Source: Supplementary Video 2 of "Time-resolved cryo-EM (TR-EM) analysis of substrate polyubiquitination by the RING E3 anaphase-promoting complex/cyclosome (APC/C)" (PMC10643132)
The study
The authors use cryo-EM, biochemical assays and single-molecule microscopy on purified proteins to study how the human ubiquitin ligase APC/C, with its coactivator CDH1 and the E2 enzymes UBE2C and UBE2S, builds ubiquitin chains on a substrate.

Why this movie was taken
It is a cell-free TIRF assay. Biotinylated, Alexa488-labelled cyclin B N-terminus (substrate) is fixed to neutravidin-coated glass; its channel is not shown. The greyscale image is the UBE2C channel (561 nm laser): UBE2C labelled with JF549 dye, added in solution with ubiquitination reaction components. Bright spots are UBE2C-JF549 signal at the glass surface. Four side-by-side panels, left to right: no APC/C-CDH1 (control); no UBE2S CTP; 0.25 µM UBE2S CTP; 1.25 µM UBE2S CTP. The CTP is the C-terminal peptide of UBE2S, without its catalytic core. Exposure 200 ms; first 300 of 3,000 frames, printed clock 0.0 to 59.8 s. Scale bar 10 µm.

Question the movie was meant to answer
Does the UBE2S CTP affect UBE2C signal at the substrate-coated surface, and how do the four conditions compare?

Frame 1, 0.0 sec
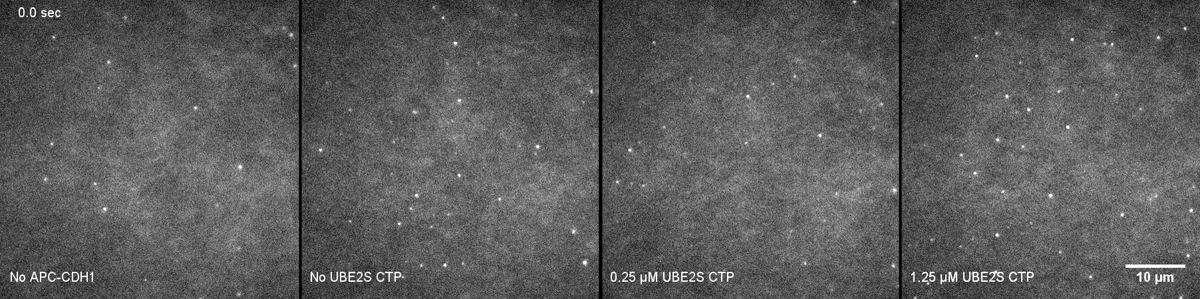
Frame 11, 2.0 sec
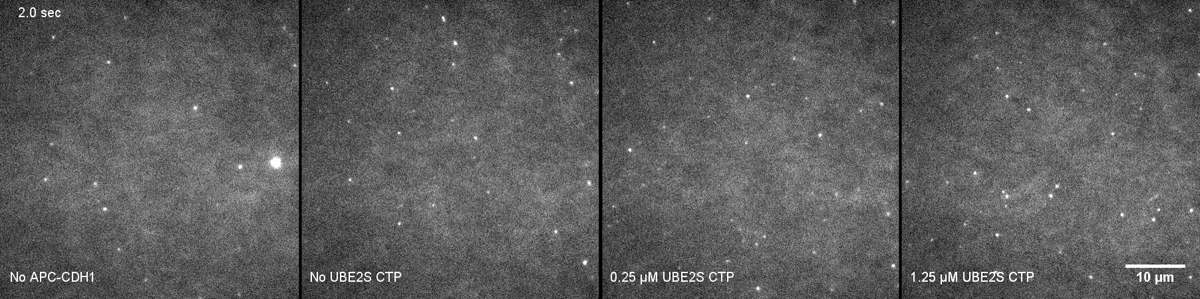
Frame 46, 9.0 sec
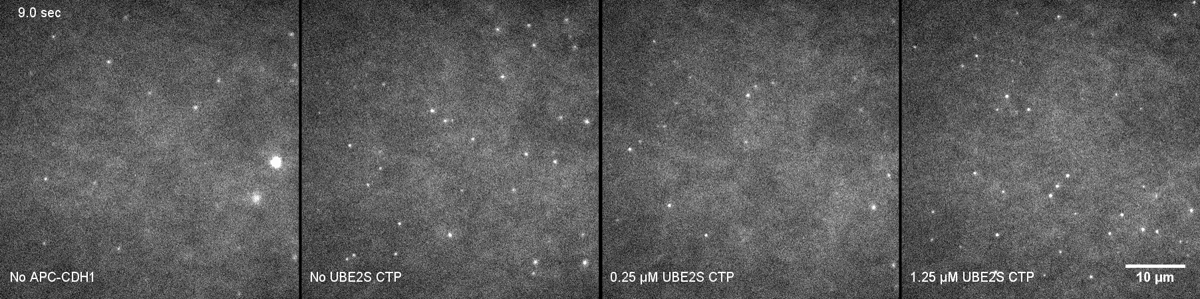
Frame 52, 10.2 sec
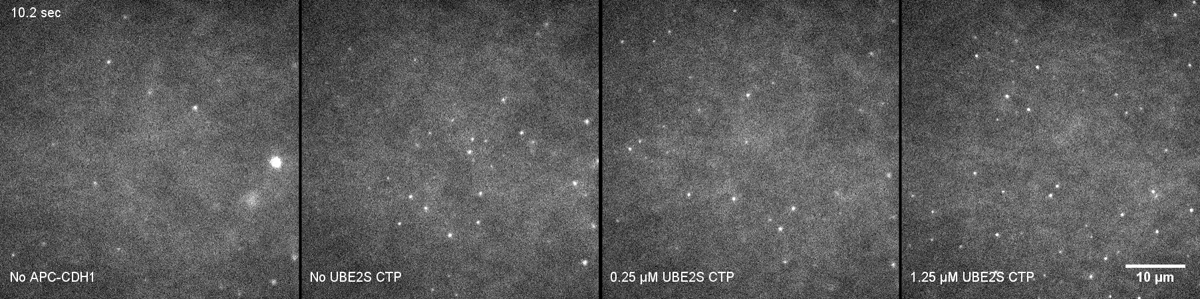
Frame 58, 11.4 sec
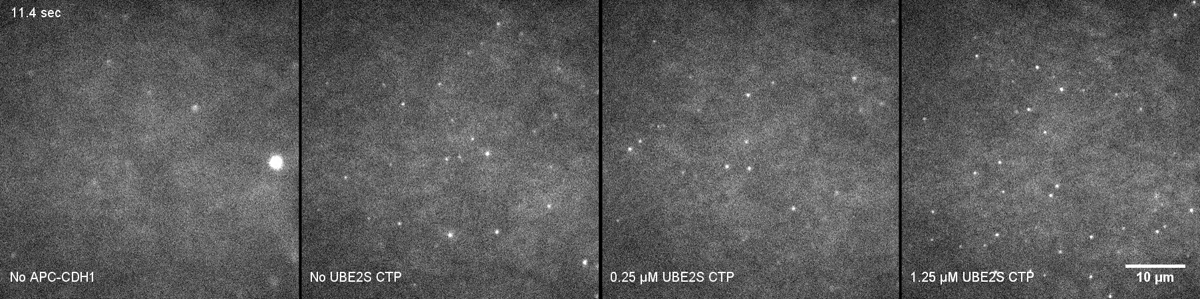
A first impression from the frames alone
Brief UBE2C arrivals halve with CTP at both doses, while long occupancy keeps rising with dose. By the notes' counts, new visits away from long-held sites fall from about 57 per second without CTP to 28 and 27 at the two doses. Mean occupancy does not follow: about 22, 25 and 41. Sites held over 10 s number about 3, 14 and 27. A simple effect on UBE2C release should lengthen stays without halving arrivals. Arrivals look already saturated at 0.25 µM while persistence is not, so two effects may be present. Inference: CTP could suppress a short-lived docking mode and separately stabilise a longer one, or convert repeated short visits into merged occupancy. The plain alternative is a lower density of active APC/C-CDH1 on both CTP surfaces.

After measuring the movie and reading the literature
Peptide: fewer brief enzyme visits, more long ones
In one imaged field per condition, visits of the enzyme UBE2C lasting under 0.7 seconds are about half as many with the helper peptide at either dose, while visits of two seconds or more are more common and clearly so only at the higher dose; whether the peptide or a difference between chambers causes this is untested.

UBE2C is the E2 that places the first ubiquitins on APC/C substrates. The authors ask whether the tail peptide of the second E2, UBE2S, helps UBE2C dock, and conclude that it raises docking events. The first reader saw brief arrivals halve while long stays increase.

There is one field per condition. No replicate field, APC/C count or peptide mutant is available, so cause cannot be tested here.

The counts hold. Brief arrivals run 54.9, 27.8 and 28.6 per second at 0, 0.25 and 1.25 µM peptide, against 2.7 without APC/C. Events of up to three frames number 3216, 1661 and 1732, lower in 16 of 16 blocks of the field at both doses. Spot brightness is matched and artificial spots are recovered equally.

Long stays need narrowing. At 1.25 µM, events of at least a second rise 2.5-fold (95% 1.6-4.2). At 0.25 µM the rise is 1.5-fold and not significant (0.9-2.5); no gain appears at 1-1.8 s, only from 2 s upward (84 against 31). Without peptide, stays of 2 s or more equal the APC/C-free control (31 and 28), and stays over 10 s are fewer than in that control (4 against 13). Nonspecific sticking is therefore a real part of long stays, and 0.25 µM is weak evidence.

Dwell time matters for the published conclusion. With no cutoff, peptide fields have fewer events than the no-peptide field; with a one-second cutoff they have more, in the order the paper plots. Published durations have almost nothing below half a second. I infer that sub-second visits were mostly left out; Methods state no cutoff.

Lower APC/C density alone cannot explain 1.25 µM, where brief and long events move in opposite directions. At 0.25 µM, lower density plus extra sticking could. Merging is unlikely, with about 26 brief visits lost per second against 1.4-2.9 slow ones gained, although some sites are revisited. Depletion within the minute is excluded by near-flat rates. I favour a chamber difference in brief visits combined with the known peptide effect. A peptide-sensitive short docking mode is the more interesting alternative; its parallel with the fall in partially raised APC/C on adding UBE2S is inference. The fast lifetime, near 0.2 s, is at the exposure limit.

The paper, the nearest known work, reports more events and plots longer durations. I did not find the loss of brief arrivals there or in my searches. The deciding step is to recount the authors' three full replicates without a dwell cutoff.

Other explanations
1. CTP suppresses a short docking mode and stabilises a longer one (about 20%). For: brief visits are APC/C-dependent and fall in 16 of 16 blocks at both doses; at 1.25 µM brief and long move in opposite directions; in Fig. 3b partial 'CRL up' falls from about 0.45 to 0.17 with UBE2S. Against: n=1 field, no mutant, Fig. 3b used full UBE2S rather than CTP, no gain at 1-1.8 s at 0.25 µM, and slow lifetimes overlap within error.

2. Brief visits merged or converted into long ones (about 8%). Against: about 26 brief visits per s lost for 1.4-2.9 slow gained; few gaps in long tracks (2.8-3.2% with CTP, 3.8% without). For: intensity CV of long tracks is slightly higher with CTP (0.12-0.13 vs 0.09-0.10), and long tracks recur at the same sites (306 tracks at 182 sites), so some rebinding occurs.

3. Detection, display or crowding artefact (about 5%). Against: equal amplitudes and equal recovery of injected spots. For: 0.25 µM long spots are slightly wider (sigma 1.25 vs 1.10-1.16).

4. Faster ubiquitination or substrate depletion with CTP (about 10%). Against: brief rates are nearly flat over the minute, and the parallel gel shows no obvious acceleration by CTP (by eye). For: delay from mixing to frame 1 is not stated; added Ub could lengthen APC/C binding.

5. Long stays are glass sticking. Sufficient for the no-CTP panel, possible for part of the 0.25 µM excess, unlikely for 1.25 µM (137 vs 28 at >=2 s).

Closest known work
Nearest: PMC10643132 (source; opened). Same assay; reports more UBE2C events with CTP and plots longer durations. Left as new: the fall in sub-0.7 s visits and the dependence of the CTP effect's sign on dwell cutoff, in one field per condition.

PMC8764033 (opened, passages only): single-molecule dwell times of degron ligands on immobilised yeast APC/C. Differs: substrate off-rates, not E2; no CTP in the passages read.

PMC5717348 (review; opened, passages only): UBE2C binding depends on a coactivator-driven shift of the catalytic module; UBE2S binding does not. Differs: no single-molecule E2 kinetics in the passages read.

PMC12169662 (opened, passages only): APC11 RING inhibitors; UBE2S uses a surface distinct from UBE2C. Differs: no CTP, no dwell data in the passages read.

PMC5482060 (abstract only): apparent residence times depend on acquisition and sampling bias, the general form of the cutoff point.

Not read: Lu 2015, PMC4449139 (not in the collection), and the 2020 paper on UBE2S activating UBE2C priming (not returned). Both remain leads.

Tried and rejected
- Repeated frames, background change: none.
- Noise peaks as brief events: rejected by inverted contrast and threshold sweep.
- Mobile spots broken into one-frame tracks: no pair excess at 6-20 px at lag 1; mild excess at 4-6 px without CTP (56 seen, 35 expected), too small to matter.
- Display scaling, focus, crowding: rejected.
- Depletion during the movie: brief rates nearly flat.
- One hot region of the field: rejected; brief deficit in 16 of 16 blocks.
- Density difference alone: rejected at 1.25 µM; NOT firmly rejected at 0.25 µM, where sticking could supply the long excess.
- My own earlier claim that all visits over a second rise at both doses: narrowed; at 0.25 µM the gain appears only at >=2 s.
- Merging of brief visits: not supported by numbers or gaps.
- Counting active APC/C from repeat visits: excess returns too few (0.03-0.07 per visit).

